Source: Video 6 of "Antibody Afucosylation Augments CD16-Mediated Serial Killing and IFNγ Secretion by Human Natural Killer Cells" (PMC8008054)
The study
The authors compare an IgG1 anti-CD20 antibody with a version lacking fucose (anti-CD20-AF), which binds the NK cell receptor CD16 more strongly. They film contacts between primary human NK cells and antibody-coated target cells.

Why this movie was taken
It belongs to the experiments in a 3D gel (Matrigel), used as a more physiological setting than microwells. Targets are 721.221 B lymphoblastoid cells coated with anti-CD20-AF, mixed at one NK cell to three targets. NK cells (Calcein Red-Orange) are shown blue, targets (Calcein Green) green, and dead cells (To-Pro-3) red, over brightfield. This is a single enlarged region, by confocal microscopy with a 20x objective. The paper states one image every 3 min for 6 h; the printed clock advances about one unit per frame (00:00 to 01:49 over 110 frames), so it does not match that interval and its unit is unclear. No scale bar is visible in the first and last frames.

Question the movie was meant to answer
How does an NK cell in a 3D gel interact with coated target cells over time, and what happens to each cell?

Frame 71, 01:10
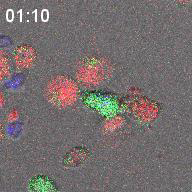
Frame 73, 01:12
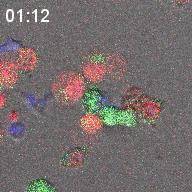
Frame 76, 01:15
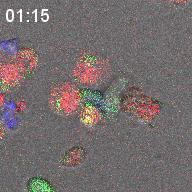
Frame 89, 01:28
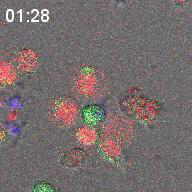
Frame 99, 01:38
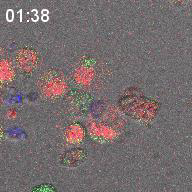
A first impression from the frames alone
NK signal lies within the outline of a round live target for about 12 frames, and that target leaks as the NK cell emerges. Seen: from about frame 78 the target becomes round with a dark brightfield rim. NK dye appears inside its outline at frames 81 and 85, with no separate NK body beside it. By frames 88-91 the NK body is at the edge and then outside, and the target pales steadily from about frame 92. Inference: overlap above or below is the simplest reading. A temporary cell-in-cell state (emperipolesis) followed by exit is also possible, and the leak close to the exit is what makes it worth checking. The notes called internalisation unlikely because the NK cell came out, but exit alone does not exclude it.

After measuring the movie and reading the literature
Killer cell overlies its target, probably not inside
In this one event a killer cell's colour lies within its last live target's outline for about half an hour; measurements fit overlap or a shallow dent better than entry, and the apparent exit is mostly the target moving off.

A natural killer cell that has already killed several antibody-coated B cells turns to the last live one in its cluster. For about half an hour its colour lies within that target's round outline. Then it appears outside, and the target loses its dye. Did it go in and come out? This is one event in one movie, and the decisive test, a z-stack with a membrane label, cannot be run here.

The overlap is real. At least 90% of the blue blob is within the green outline in 8 of 10 frames from 81 to 90, with excursions at 82 and 88. Blue is generally above that in targets without a killer cell, though the ranges overlap slightly. Green falls from frames 91-92, within one or two frames of separation.

One measurement went partly against simple overlap. Over all ten frames, green under the killer cell is 0.87 +/- 0.05 of that at matched positions, and is below 1 in 7 of 10. My first version on six frames showed no deficit and was too favourable. The deficit is still smaller than that of synthetic holes removing half the dye (0.67-0.73) or 80% (0.38). It allows a dent in the target and makes full entry unlikely.

Two other tests disfavour full entry. At separation the target moves about 15 px and the killer cell about 7 px, so the exit is mostly the target moving off; a neighbouring corpse moves too while a lower one barely does. And the target's area is only 2-6% larger during overlap at three of four thresholds, and does not shrink afterwards; a fourth, low threshold gave a fall within frame scatter. Engulfment should add about 19-40% (inference).

Overlap recurs without enclosure. In Video 7 a killer cell crosses a green target with its ends sticking out and green largely preserved; this was clear over live targets in 1 of 4 other movies. Containment followed by exit and leak was found in none of the 4, though the search was not exhaustive. In this movie target 3 shows a similar rim and leaks with the killer cell at its edge.

The source paper shows the moment in Fig 3B and calls it an encounter followed by lysis. Figs 2 and 5 and the supplement text add no internalisation. The nearest paper opened, PMC9016064, shows killing from inside by NK92MI cells in liver cancer cells, a different host and with established enclosure.

I put overlap at about 80%, a dent or cup at 14% and transient entry at 5%. Depth order and the cause of the leak are untested. Nothing new is established.

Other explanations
Indentation or deep cup, NK partly buried in the target surface, about 14%. For: mild green deficit (0.87, 7 of 10 frames); NK capping target 3 at 38-44. Against: no growth of the outline; overlap alone also gives 0.8-1.3 in Video 7. Not separable from overlap in a single view.
Full transient cell-in-cell with exit, about 5%. For: containment in 8 of 10 frames, leak within 1-2 frames of separation, mild green deficit; in-cell killing is published (PMC9016064). Against: deficit smaller than a half-depth hole, size change at most +6% at three of four thresholds, target rather than NK does most of the moving, no vacuole seen. A thick optical section would weaken the dye test.
Colour bleed or compression alone, about 1%. For: lone targets give peaks of 28-31, and mean-blue ranges overlap slightly. Against: persistence through 81-90 and continuity with the NK body before and after.
Leak caused by exit: not needed. Target 3 loses green (31,154 at 40; 15,150 at 50) with the NK at its edge, 1 comparison. The order of leak and movement is unresolved at 3 min.

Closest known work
Nearest, PMC9016064 (opened, passages): NK92MI cells inside PLC/PRF/5 liver cancer cells kill the host (>60% in 24 h, about 8% from outside) and <13% of inner cells die. Same: host death, NK survival. Differs: established enclosure, carcinoma host, NK line.
PMC3824662 (opened, passages): internalised killer cells usually die inside MCF7; before the vacuole closes they can kill the host.
PMC3610684 (opened, passages): survey; common in carcinoma hosts, low in K562; Raji B cells listed as the cells entering.
PMC8008054 (opened, passages): same movie, read as contact and lysis.
PMC1828617 (abstract only): antibody-enhanced serial killing.
Left as new: nothing established; only the untested possibility of entry into an antibody-coated B lymphoblastoid target.

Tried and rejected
Stage drift: lower corpse moves only about 4 px while target and left corpse move 14-17 px. Registration on the right-hand corpse was too noisy.
Fixed-window NK tracking (3 px): biased, replaced by a following window (about 7 px).
Dye test on 6 chosen frames: too favourable, replaced by all 10 frames. Uncontrolled green ratios mixed edge fall-off with dye loss.
Dark rim as a sign of enclosure: also around target 3.
Repeated or spliced frames: none.
Automatic overlap counts: hits at peak 28-33 are contaminated by bright lone targets.

